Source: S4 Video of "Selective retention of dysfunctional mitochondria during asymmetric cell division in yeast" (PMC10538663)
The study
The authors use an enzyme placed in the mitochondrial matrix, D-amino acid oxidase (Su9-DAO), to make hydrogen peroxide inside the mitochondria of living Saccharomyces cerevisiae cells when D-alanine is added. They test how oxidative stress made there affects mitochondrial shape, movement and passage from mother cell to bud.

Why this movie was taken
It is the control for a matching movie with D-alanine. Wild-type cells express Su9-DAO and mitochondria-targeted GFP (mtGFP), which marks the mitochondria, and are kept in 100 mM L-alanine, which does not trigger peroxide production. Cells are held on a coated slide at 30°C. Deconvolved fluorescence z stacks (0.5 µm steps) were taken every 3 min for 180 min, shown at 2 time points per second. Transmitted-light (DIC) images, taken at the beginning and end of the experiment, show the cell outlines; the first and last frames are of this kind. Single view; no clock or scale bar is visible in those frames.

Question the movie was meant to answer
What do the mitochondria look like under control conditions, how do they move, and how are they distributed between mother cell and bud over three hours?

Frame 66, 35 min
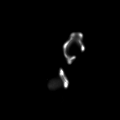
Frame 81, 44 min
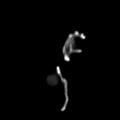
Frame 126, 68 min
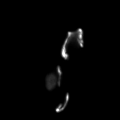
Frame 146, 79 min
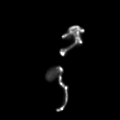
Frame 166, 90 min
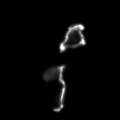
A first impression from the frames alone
The mother's bud appears to grow large before it holds any lasting mitochondria. Frames: the daughter's whole network moves away from the mother from about 35-44 min. By 101 min most of its eventual shift has happened and the gap is wide. Yet the only mtGFP in the gap before then is a short arm at about 90-98 min that disappears. A lasting branch enters from about 106 min. The last frame shows a large bud in that gap. Established: mitochondria usually enter yeast buds soon after emergence and are captured at the tip. Inference: if the bud caused the displacement, stable inheritance lagged far behind bud growth here. The cause could be the mother's very small mitochondrial pool or late tip capture.

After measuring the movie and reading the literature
Yeast bud filled late, bud size unseen
In one unstressed yeast mother cell, no lasting mitochondrion is seen in her next bud until about 102 min, but the bud's size at that moment was never imaged, and similar empty buds are common among the paper's control cells.

The bud's size at first entry was not imaged, so the central claim, that the bud grew large before it held lasting mitochondria, cannot be tested directly. What follows concerns 1 mother and 1 bud.

Yeast mothers normally pass mitochondria into a new bud while it is small. Here mother and daughter networks part at 9 min. The mother stays fixed while the daughter's network moves away by about 25 px, close to the final bud's 28 px in that direction. A tubule end sits 2-4 px from the neck through 96 min. An arm enters the bud base at 84 and 90 min, is absent at 87 and 93-99 min, and returns for good at 102 min. By then 68-79% of the shift has occurred, whichever edge measure, threshold or fit is used. A wide gap before lasting entry is therefore confirmed; a large bud is inferred.

The timing of bud growth is ambiguous. The lower edge speeds up after about 75-77 min, just before the first arm, which suits a bud filled close to the usual 10-20 min after emergence. But half of the shift precedes that, the midpoint has no such break, and the upper edge jumps at 18-27 min, perhaps from the daughter hinging. Dim mitochondria are not excluded because the background is clipped to zero.

The reader's proposed causes are untested. Against a supply shortage, the mother holds 27-43% of the pair's bright signal with no sustained rise before entry, although images are saturated. Late tip capture has no marker.

Other movies make the state look ordinary. In S8, a control where the bud outline was seen, a bud about 23 px across is empty at the first frame with a tubule tip at the neck, and is entered 3 min later; S1 and S5 buds already hold mitochondria (1 empty of 3). S8 is a mutant diploid, so it is a loose match.

The paper shows an empty medium-sized control bud (Fig 3A) and counts about 13% (Fig 3B); other control bars imply about 8-27% (Figs 4, 5, 7). Against this, Fig 3H gives about 0.5%. The time course in S4 is not described in the passages read. Nearest opened work is PMC8627559, on normal entry into small buds. What is left is one cell's brief entries and withdrawal at the neck, which would need bud outlines at every time point in many cells. Interest is low.

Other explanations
The first two are alternatives to the best reading; 3 and 4 are possible causes and overlap with 1.
1. Truly late filling, bud emerging at about 20-35 min and filled 60-80 min later: about 25%. For: single-ramp onset of 13-18 min for the edge, and a steady midpoint ramp. Against: no bud outline in between; the early jump at 18-27 min may be the daughter hinging or its network rearranging, and daughter growth adds to the shift.
2. Dim mitochondria in the bud before 102 min: about 10%. For: clipped background, faint 3-6 level signals at 60-81 min. Against: structures of 20-50 levels are detected.
3. Small mitochondrial pool in the mother as cause: about 10%. Against: 27-43% of mother+daughter bright signal from 15 to 105 min, with no sustained rise before entry, and a tubule end 2-4 px from the neck through 96 min. For: the mother did hold the smaller share throughout. Weakness: saturated projections.
4. Late tip capture through Mmr1/Myo2: about 15%. For: the arm enters and withdraws twice. Against: no marker; a bud just emerging would look the same.
5. The lower final cell is the original daughter, emptied: under 5%. For: similar place and size in the two DIC images. Against: its network moves upwards continuously, and the top cell is larger and has its own bud.

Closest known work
PMC10538663 (source, opened): counts mitochondria-free buds in unstressed controls. Same strain type and state; differs in being single-time images.
PMC8627559 (opened in passages): live 3D imaging, mitochondria enter small buds 10-20 min after emergence, after vacuoles. Same process with outlines; differs in that the passages read describe no entry into a large bud.
PMC9010424 (opened in passages): Mmr1 turnover; no entry timing against bud size in those passages.
PMC10783438, PMC5766657, PMC4742906: search openings only.
Left as new: only the time course in one cell, with a tubule held at the neck, brief entries, then lasting entry.

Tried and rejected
Bud outline from cytosolic haze: haze in the bud appears only once tubules are there, so it gives no size at entry. By 123 min it reaches about x=83-86 against a DIC edge near 90. Stage drift: rejected, mother static. Gap spike at 69 min: a fragment of the daughter's network; the 'bud interior' values of a check before 93 min likewise include the daughter. The displacement fractions of a check are discarded because its baseline merged mother and daughter; a check repeats them with the baseline fixed at row 66 for the edge and 52.5 for the midpoint; one of its twelve fits did not converge. My first report said that S8's existing bud held mitochondria at or near the start: the bud is empty at the first frame and entered at the second. Daughter's own bud as a control: its arm reaches column 26 by 180 min, but its outline is seen only at the end.

